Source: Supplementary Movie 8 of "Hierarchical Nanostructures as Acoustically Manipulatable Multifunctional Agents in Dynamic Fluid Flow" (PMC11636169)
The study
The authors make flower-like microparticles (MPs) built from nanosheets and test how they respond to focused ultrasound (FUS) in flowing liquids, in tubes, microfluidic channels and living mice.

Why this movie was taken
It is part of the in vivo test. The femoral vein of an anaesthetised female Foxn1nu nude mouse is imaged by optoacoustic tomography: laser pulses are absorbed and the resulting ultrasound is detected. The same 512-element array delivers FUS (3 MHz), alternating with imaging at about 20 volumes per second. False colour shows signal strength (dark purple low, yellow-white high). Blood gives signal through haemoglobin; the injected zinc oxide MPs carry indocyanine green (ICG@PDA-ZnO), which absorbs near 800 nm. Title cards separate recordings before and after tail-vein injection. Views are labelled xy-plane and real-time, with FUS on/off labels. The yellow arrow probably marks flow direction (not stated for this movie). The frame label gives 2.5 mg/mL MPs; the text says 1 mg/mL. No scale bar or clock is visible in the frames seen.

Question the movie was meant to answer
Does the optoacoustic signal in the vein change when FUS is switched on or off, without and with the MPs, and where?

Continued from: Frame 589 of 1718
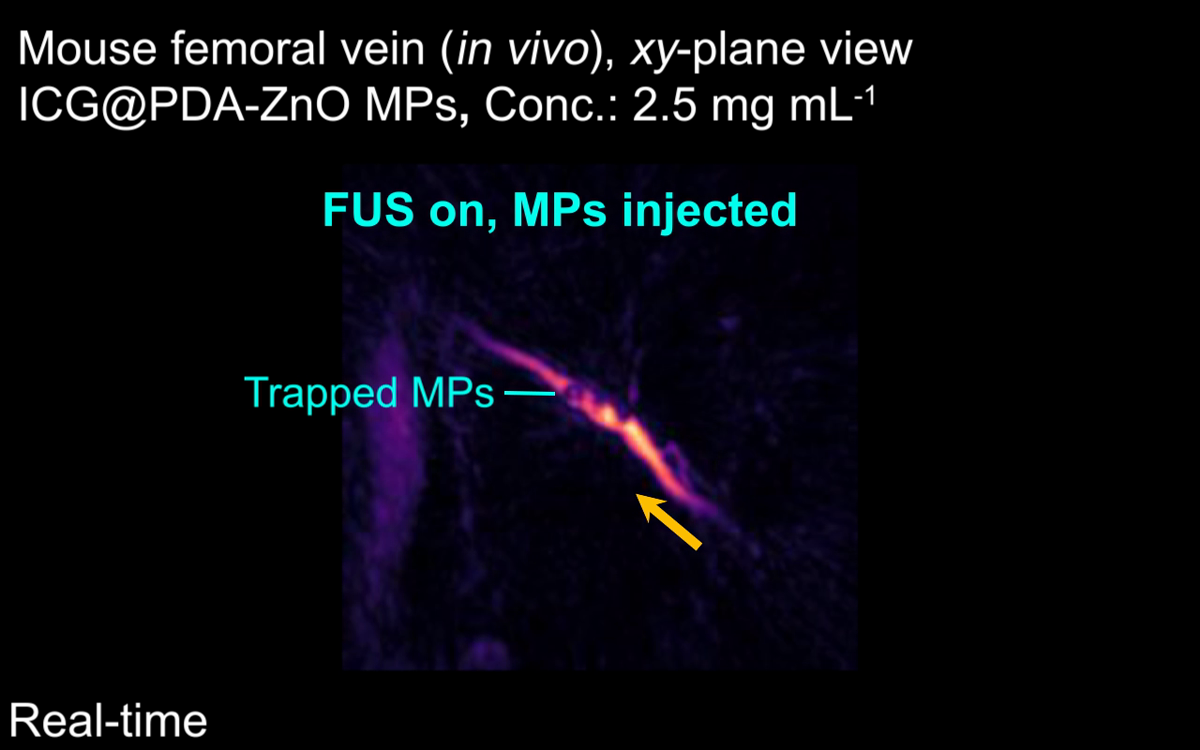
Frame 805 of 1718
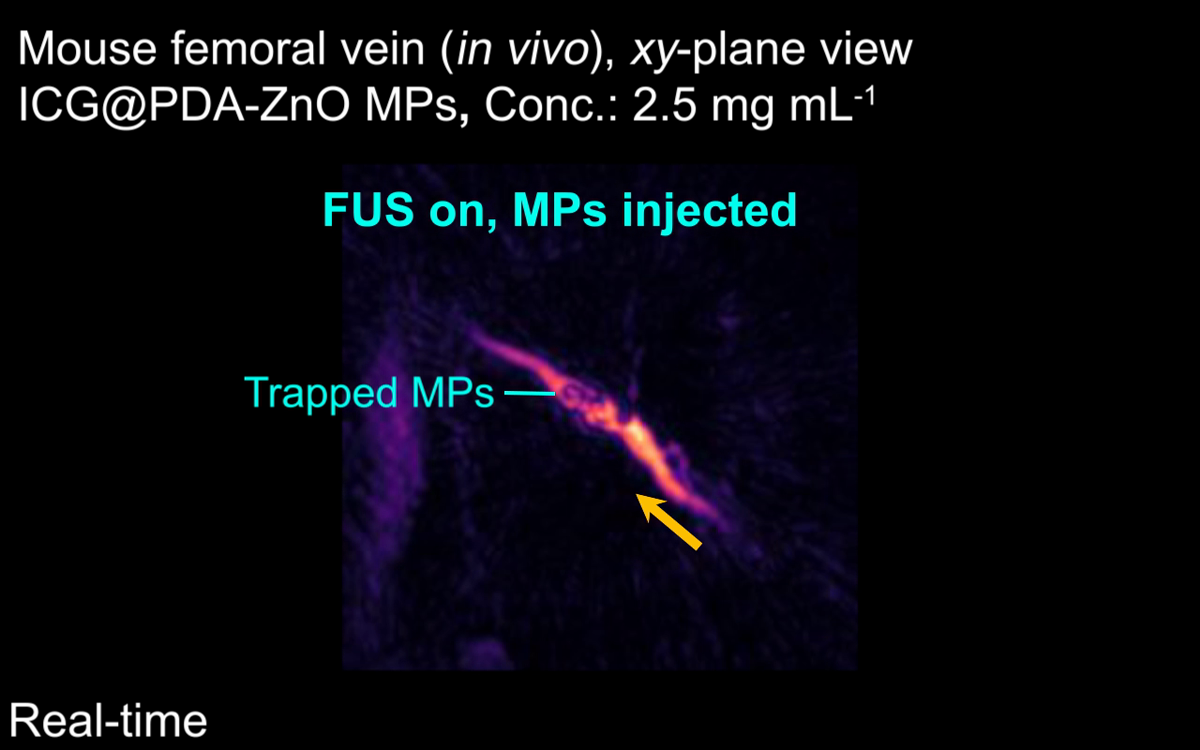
The focus changes form under labelled ultrasound: the open break fills partly and becomes a dim core ringed by stronger signal, recognisable soon after the label and clearer through the interval. Signal there rises by about 40 percent against the thigh, yet the site stays dimmer than the vein on either side. The faint ends of the vein also gain, the trunk end by about a fifth and the upstream end by about a third, so much of the rise is shared along the vessel and probably reflects circulating dye or a fuller vein.

The excess at the focus could be absorbing particles collecting, or simply blood re-entering the break. A packed cluster excluding red cells could leave a rimmed core, as could a wall pushed inward or a reconstruction error. Venous blood normally crosses so short a stretch within about a second, so a stationary pattern is not cargo drifting past.

The compact spot between focus and junction stays strong for most of the interval, then breaks into a curled pattern continuous with the ring. The column above the junction keeps widening, now about 60 percent broader than at the start. Partial obstruction could cause that, but the brighter trunk end argues against complete blockage. Trapping remains possible but unproven.

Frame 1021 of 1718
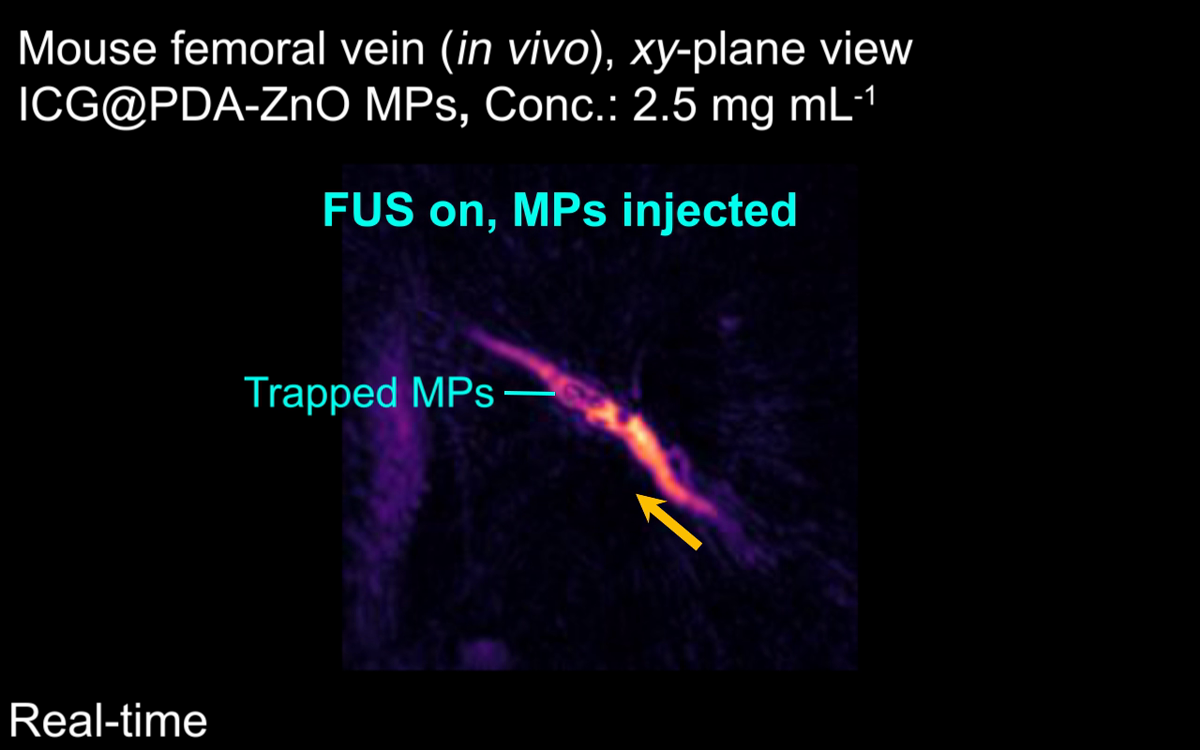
The vein approaches a steady state under continued ultrasound: the ringed disturbance at the focus neither grows nor clears over several more seconds, while blood still fills the vein on both sides. Its dim core and curled rim stay in place and its signal levels off, and the vein-wide rise has also nearly stopped. A second, fainter notch opens just on the trunk side of the ring, so the disturbed stretch now extends slightly downstream, while the beads toward the junction flicker in place. Steady upstream collection of particles is therefore not supported.

If particles are held, arrival and loss may now balance, or few may still be circulating after capture by liver and spleen. A packed cluster excluding red cells could leave a rimmed core, but its indocyanine green should absorb, unless the detectors mainly capture the cluster's edges. Vein wall deformation or a reconstruction disturbance would also stay fixed at the focus. The vein above the junction remains broad and widens only slightly more, while the trunk end slips back by roughly a tenth. Persistence alone cannot separate these causes; switching the sound off could.

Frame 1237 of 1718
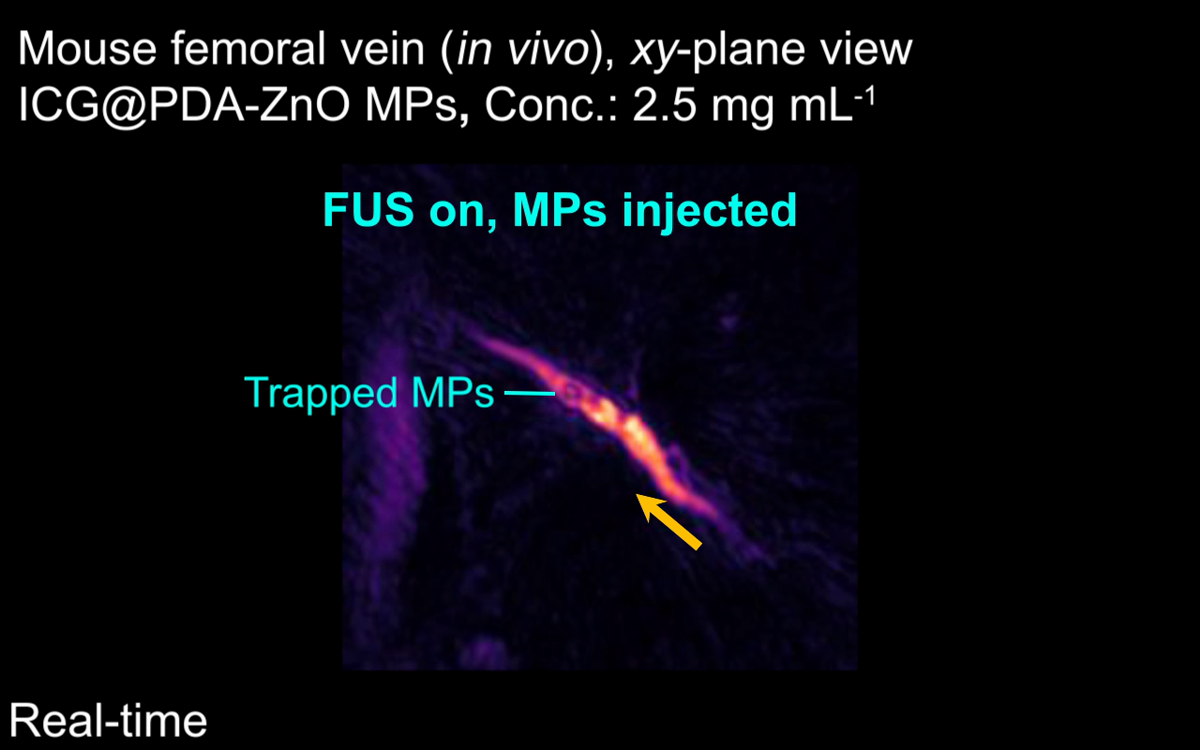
The vein holds nearly the same state under continued ultrasound. The marked focus keeps its small dim core and stronger rim, the fainter notch on its trunk side fades toward the end of the interval, and the blood column upstream flickers between separate beads, a brief curl and a stronger spot. This stretch has now stayed disturbed for roughly 20 to 30 seconds of labelled ultrasound, assuming ordinary playback rates.

A trap still being fed should gain indocyanine green absorption, yet signal at the focus stays level. If particles are held here, the cluster has probably reached the size at which flow strips particles off as fast as they arrive, or few are left circulating. The blood beyond the focus has dimmed only slightly. The vein just above the junction is about 75 percent broader than at the start but has almost stopped widening, so a progressive blockage is unlikely, while a vein kept fuller by added volume or mild resistance at the focus is possible. There is no steady local rise that would suggest marked heating. The fixed rim fits a held cluster, but equally a deformed vein wall or disturbed reconstruction.

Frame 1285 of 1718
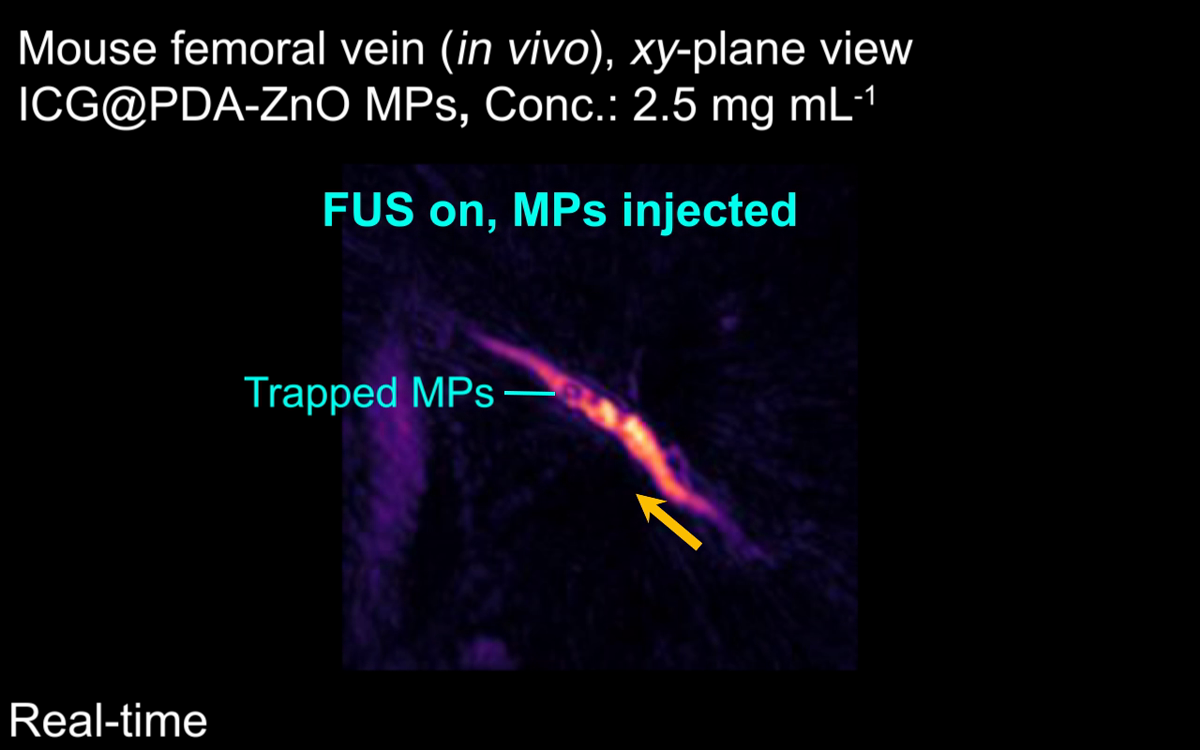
The vein does not visibly change over these roughly two seconds of labelled ultrasound. The marked focus keeps its small dim core and rim, blood fills the vein on both sides, and the beads between the focus and the side-vessel junction vary slightly in strength without moving along with the flow.

Blood should have replaced itself many times in this short stretch, so whatever shapes the pattern is fixed in place: held particles, a locally deformed wall, or a reconstruction disturbance. The absence of growth again fits a cluster that has stopped gaining particles, but a static cause with no particles predicts the same. The small bead flicker probably reflects breathing or pulse motion of the limb, or detection noise, and not particles arriving and leaving. The informative step is still the response when ultrasound stops: held particles should wash downstream and the vein regain a smooth blood column, whereas a fixed wall or tissue change should remain.

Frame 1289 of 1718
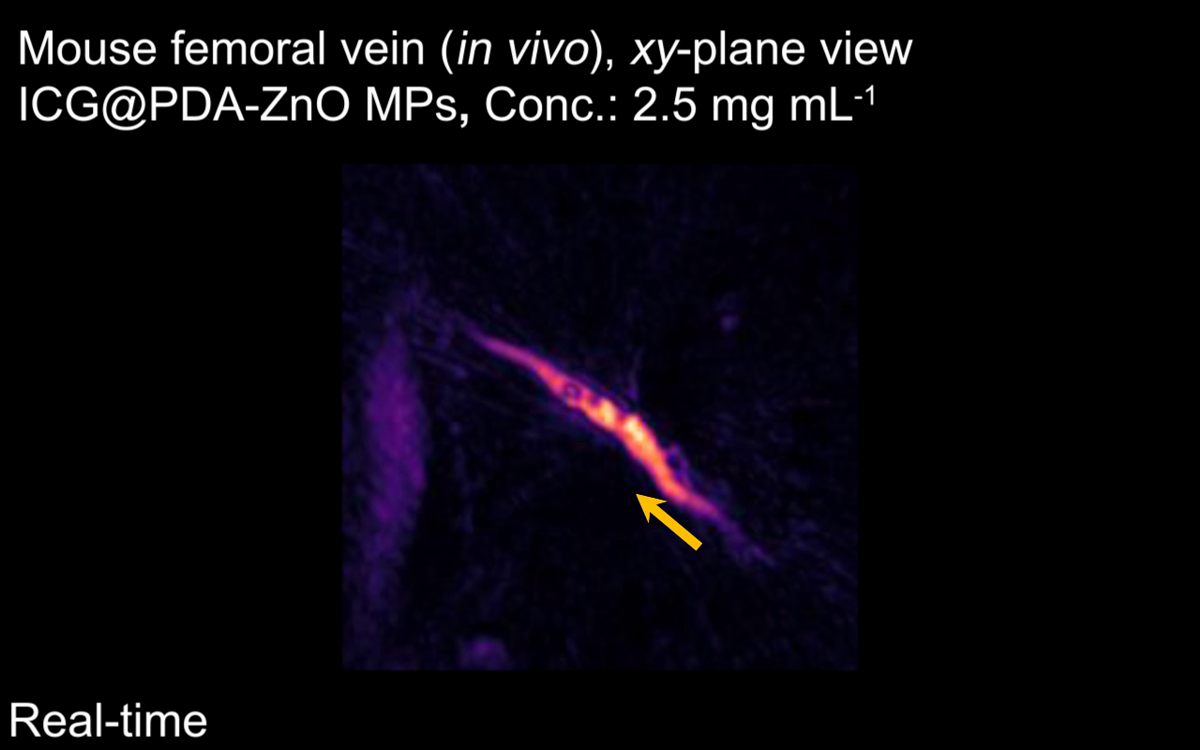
The vein has not visibly responded. The ultrasound and "Trapped MPs" labels have gone, but the focus keeps its small dim core and rim, and the neighbouring beads and the filled vein on both sides look the same.

If the sound stopped with the label, distortion caused directly by the pulses should already have ended, so an unchanged rim would count against that explanation. Released particles need longer: only a fraction of a second has passed, flow is slowest along the vein wall, and a packed cluster may take time to break up. The vein wall could also relax slowly. No "off" label is shown, however, so the sound may still be on.

The pre-injection break also outlasted its label, so persistence here would not be specific to particles. Smoothing of the blood column over the next seconds, especially with absorbing material leaving toward the trunk, would favour release; an unchanged rim would favour a fixed tissue or reconstruction feature.

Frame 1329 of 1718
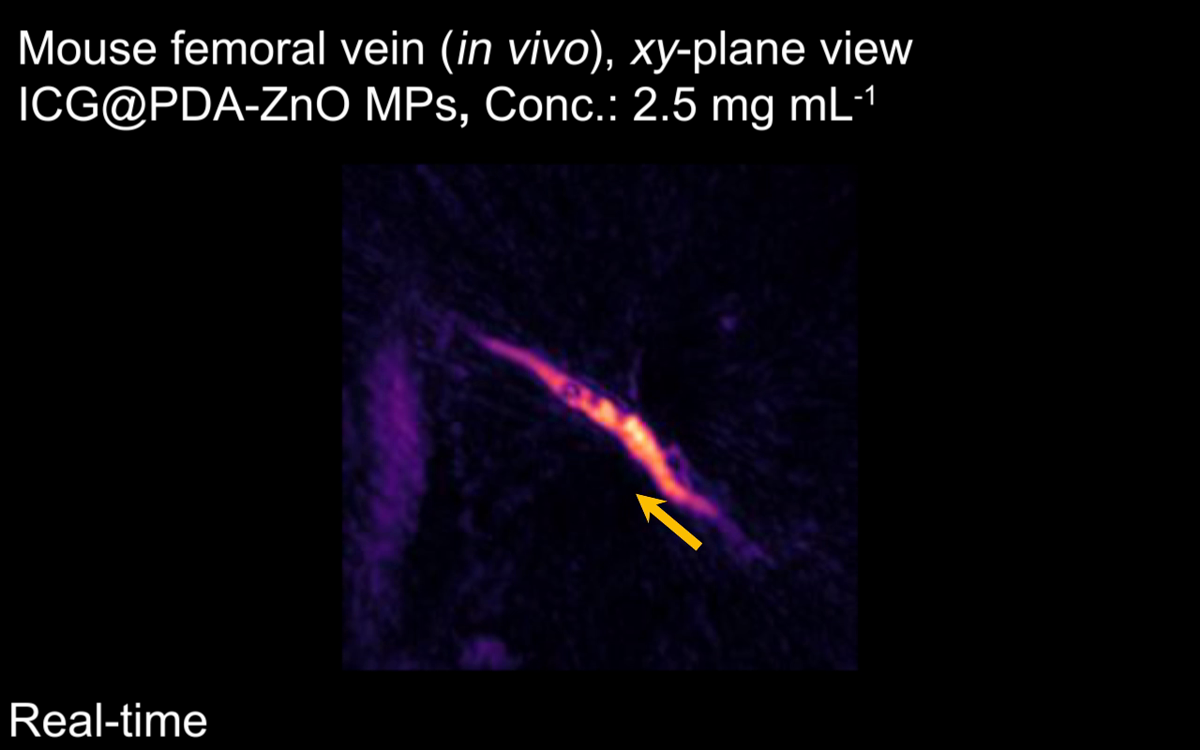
The vein still shows no lasting response, one to two seconds after the labels vanished. The former focus keeps its small dim core and rim, blood fills the vein on both sides, and no absorbing material moves off toward the trunk. Soon after the labels go, the bead between the focus and the side-vessel junction flashes while vein and thigh dim together, then all recover; this is the same in-place flash seen before injection and not release.

If the sound stopped with the label, flowing blood has probably had time to carry away a loosely held cluster, and direct interference from the pulses should be gone. What remains would then be particles stuck to each other or to the vein wall, or a tissue or reconstruction feature. But labels have been a poor guide to the vein before: the pre-injection break began ahead of its label and outlasted it. The simpler reading is that the missing label is an editing choice and ultrasound is still on, in which case release has not yet been tested.

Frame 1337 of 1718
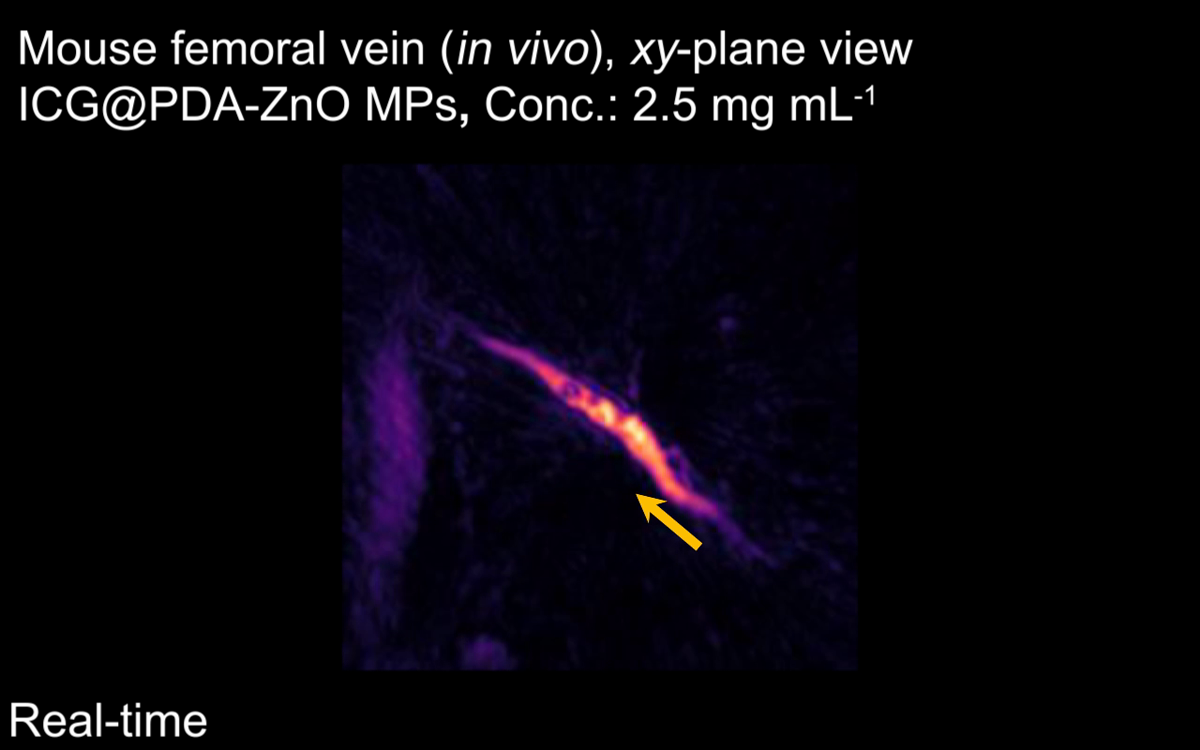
The vein does not visibly change over this fraction of a second. The former focus keeps its small dim core and rim, blood fills the vein on both sides, and no absorbing material leaves toward the trunk. The bead between the focus and the side-vessel junction stands out for a moment while the rest of the vein and the thigh dim together, then all return to their earlier state.

Blood could hardly drain from the whole limb and refill that fast, so the dimming is probably display rescaling or a brief detection change. The bead itself may have shifted with a breath or pulse. It flashed at this site before injection too, so it points to neither particle capture nor release. The unchanged rim adds little to the release test, because the interval is short and the ultrasound state is still unlabelled.

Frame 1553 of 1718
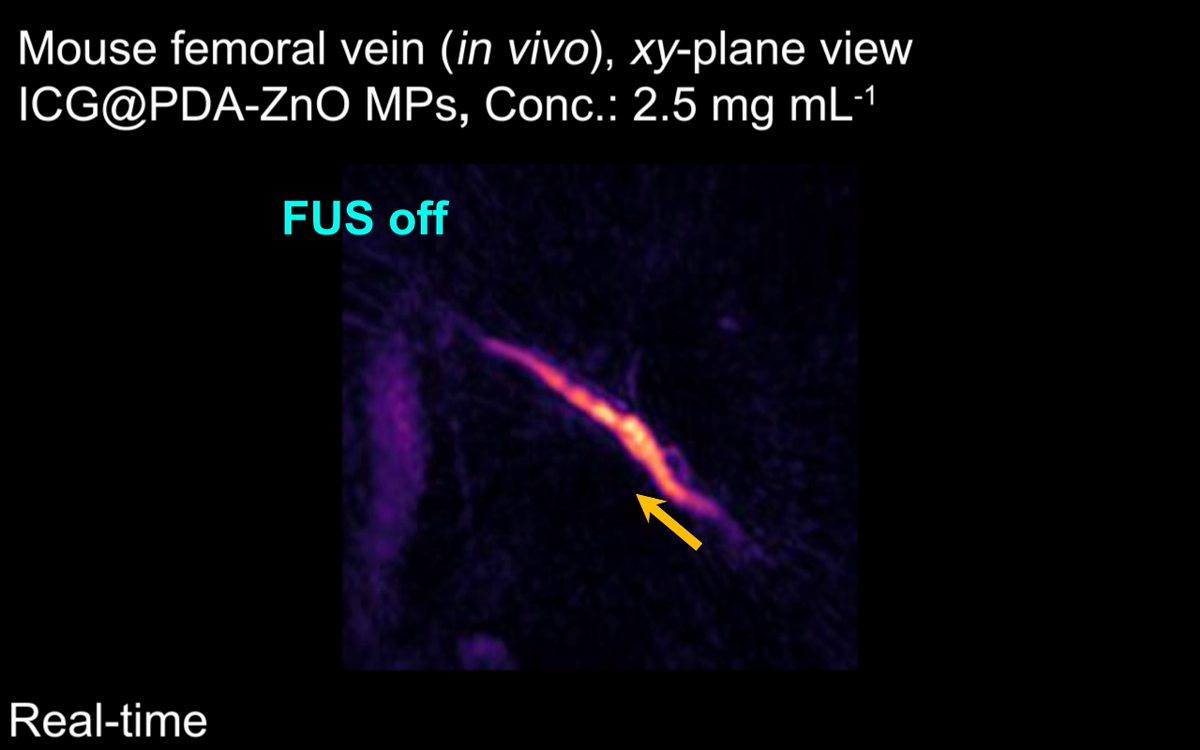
The vein regains a nearly continuous blood column at the former focus. At first the site dims a little further as the rim opens on one side, leaving a dim notch and then a narrow break like the one seen before injection. Haemoglobin signal then returns gradually, starting about 30 frames before "FUS off" appears, largely bridging the break by then and still rising afterward. The label may lag the actual switch-off, or the disturbance began clearing beforehand; ultrasound was probably on for much of the unlabelled stretch.

Recovery over a few seconds fits a held cluster thinning, breaking up and washing away, with the ring going before the simple break does. A flattened venous wall reopening, or tissue settling back, could look the same; direct pulse interference should end more abruptly. No absorbing cluster is seen travelling toward the trunk, and a similar break occurred before injection, so the recovery supports an ultrasound effect more than particle release specifically. The vein above the junction does not narrow as the break closes, so its earlier widening was not simply blood held back at the focus.

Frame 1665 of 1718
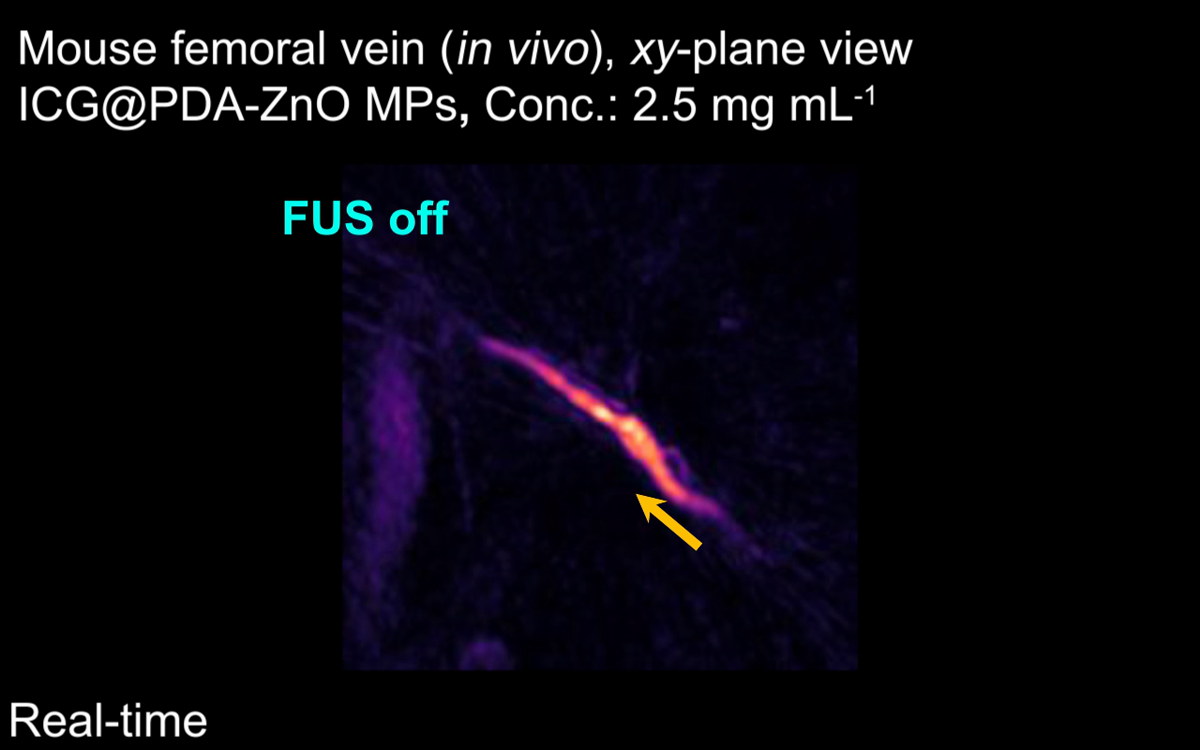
The vein keeps its restored blood column over about four to six seconds of labelled ultrasound off (at ordinary playback rates). Signal at the former focus rises slightly for about another second and then holds, about a third above its starting level against the thigh, and neither the dim core nor the rim returns. The disturbance was therefore reversible, which argues against a clot, lasting vessel damage or particles stuck firmly to the wall. It fits released particles already washed away, but also a vein wall that has re-expanded, and no cluster is seen leaving. The vein above the junction stays broad, so a lasting change such as added volume or circulating dye probably outlives the ultrasound.

The compact spot just downstream of the junction still flashes, twice strongly and about 42 frames apart, with a weaker one between, while vein and thigh dim together. The same spacing occurred before the break formed and now with ultrasound labelled off, so interleaved ultrasound is not needed. A breath-linked change is possible, though vein and thigh show no clear sideways shift in the flashes. Signal flicker here is separate from the slower, ultrasound-associated break.

